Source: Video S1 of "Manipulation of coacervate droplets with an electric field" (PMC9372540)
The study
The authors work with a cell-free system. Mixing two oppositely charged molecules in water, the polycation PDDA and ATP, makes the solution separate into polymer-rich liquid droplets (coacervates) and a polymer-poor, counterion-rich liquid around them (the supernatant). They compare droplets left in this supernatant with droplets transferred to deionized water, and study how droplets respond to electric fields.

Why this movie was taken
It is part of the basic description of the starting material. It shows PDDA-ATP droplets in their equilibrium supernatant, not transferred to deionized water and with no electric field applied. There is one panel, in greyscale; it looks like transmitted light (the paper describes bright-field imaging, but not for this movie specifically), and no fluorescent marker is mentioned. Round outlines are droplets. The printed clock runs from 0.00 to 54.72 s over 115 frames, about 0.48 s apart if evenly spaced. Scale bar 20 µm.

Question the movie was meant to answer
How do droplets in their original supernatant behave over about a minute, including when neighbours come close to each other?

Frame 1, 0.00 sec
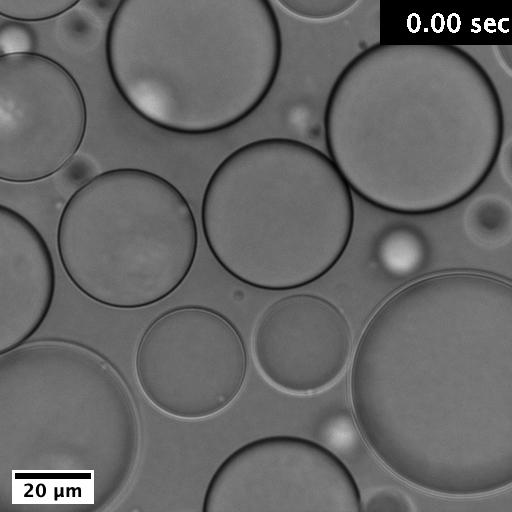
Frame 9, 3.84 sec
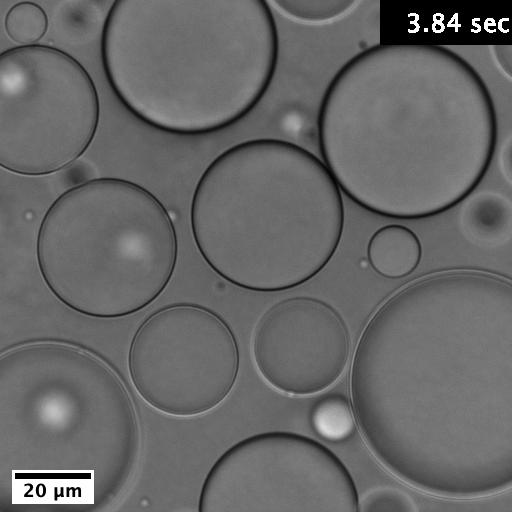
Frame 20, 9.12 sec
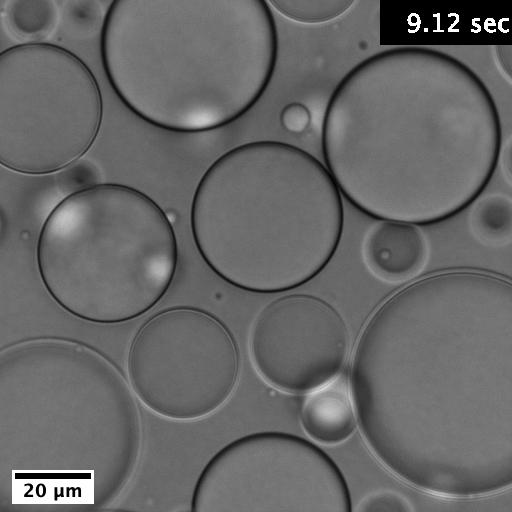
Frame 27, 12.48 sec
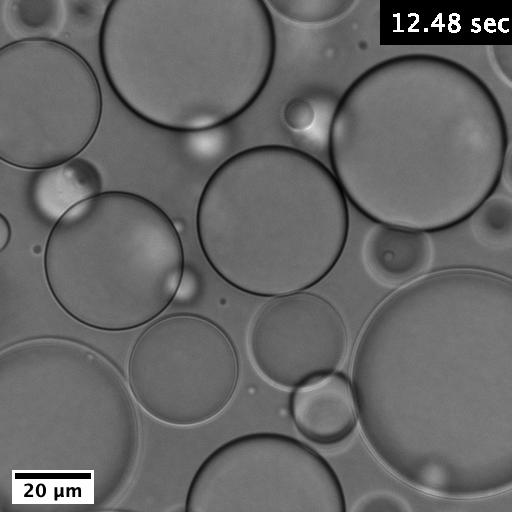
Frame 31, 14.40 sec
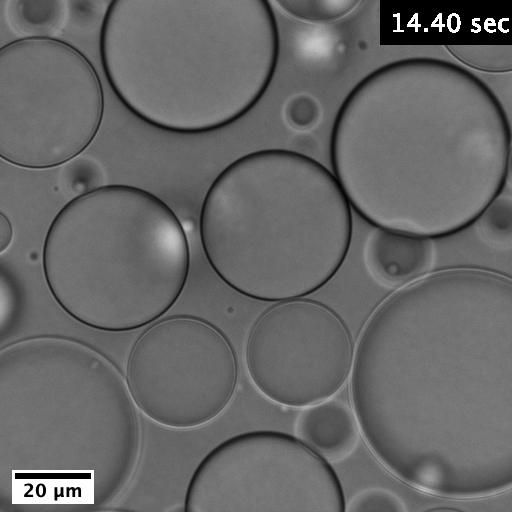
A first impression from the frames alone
Rim contrast does not follow size: the largest lower droplets may be wetting or pinned to the floor while similar-sized neighbours stay spherical. Frames: among most droplets, rims grow darker and thicker with size (upper-left and left thin, central intermediate, top and upper-right thick, 54 µm product thickest). The 26-27 µm droplets have pale rims. This order fits spheres on one floor, with larger droplets having higher equators. The lower-right droplet (roughly 58 µm by eye against the scale bar) and the big lower-left one break it: they have pale, soft rims, like settlers whose widest section has dropped below the focal plane. The 54 µm product and the lower-right droplet are adjacent and nearly equal in width, yet have opposite rim contrast. The big lower droplets also stay put when the left, central and upper-right droplets shift about 2 µm together (notes 3 and 5). Inference: the widest section of the large pale droplets is low, as in a sessile cap that has wetted or pinned to the chamber surface. If so, the field holds two droplet states, and volumes calculated for those hosts as spheres are wrong. Alternatives are stacking of the dark-rimmed droplets on deeper ones, or an uneven floor. No substrate information is given.

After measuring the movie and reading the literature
Two large droplets may have wetted the glass
In one field of liquid polymer droplets most behave as free balls that drift and merge, but 2 of the largest have their widest part too low for a ball and barely move when their neighbours are pushed, which fits droplets that have partly wetted the glass and become domes.

What is missing comes first: nobody has seen these droplets from the side, and no second supernatant movie exists. Wetting here is an inference for 2 droplets, and its cause is untested.

Coacervate droplets in supernatant settle onto the cover glass. Rim contrast then acts as a height gauge: a settler passes from bright with a dark rim, through sharp, to dark with a pale halo. Settled droplets follow the order expected of spheres on one floor, pale at R 13-15 µm and darker up to the R 28 µm product. Among 9 fitted droplets above R 17 µm, 7 are dark-rimmed and 2 are pale: lower-right and lower-left. Each has a near-equal-sized dark counterpart. The observation is confirmed.

For the interpretation, three tests bear on lower-right. It shifts least of 7 droplets when the field jumps (0.19 µm against 0.53-1.93) and over frames 1-54; three others also moved less than 1 µm at the jump, so this alone is weak. Two of 2 testable fusions among the other droplets fit spheres within 3%; one parent was small, pale and mobile, so a pale rim alone is not wetting. Last, 1 settler slides down over lower-right and nears focus while still overlapping its outline, placing it 13-16 µm above the widest section. With focus about 16 µm above the floor, that section is at most about 4-10 µm up, not 31. A cap near a hemisphere fits best.

Some results do not help. The control settler on a spherical droplet fits only with a twofold stretch of the defocus scale. Defocus of settlers on host tops failed to separate lower-left from a sphere. Overlap of a neighbour with lower-left fits both shapes. Lower-left therefore rests on rim sign and one edge's stillness.

The DI-water movies show no such caps, and the SI image of as-mixed PDDA-ATP shows only dark-rimmed large droplets, so wetting is not general. The authors used PVP to limit wetting and show a side view only of stabilised droplets. Closely related PDDA-trimetaphosphate wets most PEG-silane slides but not others. What remains new is at most the two states within one field. The use is a caution: radii from top views can overstate the volume of a wetted droplet, about twofold for a hemisphere. A z-stack would settle it.

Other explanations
1. Full sphere in a dip or lower floor: 9% for lower-right. Fits the rim sign; needs a drop of about 25 µm beside a near-touching neighbour.
2. Dark-rimmed droplets stacked on deeper ones: 5%. Small deep droplets do lie partly under some; but rim strength rises smoothly with R, and settler geometry on lower-right is independent of them.
3. Immobile only from size, crowding or distance from the push: 4% as the full account. Three other droplets also moved only 0.5-0.9 µm at the jump, so mobility alone is weak; it does not explain the rim.
4. Different refractive index in the pale droplets: 1%. No evidence; not tested.
5. Focus drift or imaging artefact: 1%. Opposite contrast coexists in single frames.

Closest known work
PMC10586374 (opened, passages): PDDA-trimetaphosphate, likened there to PDDA-ATP, partially wets PEG-silane glass at 130±5° on 80% of slides and is non-wetting on 20%; condensates commonly wet and pin. Same: a PDDA-polyphosphate coacervate partly wetting treated glass, with unreliable treatment. Differs: slide to slide, measured by confocal, PEG-silane. Left as new here: only the apparent coexistence of both states within one field, on presumed PVP glass, in 2 of 9 droplets. PMC11919390 (not opened; abstract): Ddx4N condensates, angles above 90° on membranes. PMC9372540 (source, opened).

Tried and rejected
Volume bookkeeping for lower-right growth: radius noise about 0.5 µm, partners mostly unseen. Lower-left jump in size (frames 41-42): partner off-frame. Overlap of second product with lower-left, 4.1 µm: cap predicts 4.0, sphere 4.1, no discrimination. Overlap of large product with lower-right: none. Defocus of settlers on host tops: did not separate hosts; some positions missed. Other settlers on lower-right (frames 62-70, 108-115) were seen crossing its rim but sit at the frame edge or end above focus, so only 1 settler was usable. Tracks of 'left', 'far-left', lower-left and late 'bottom' failed partway and were not used.

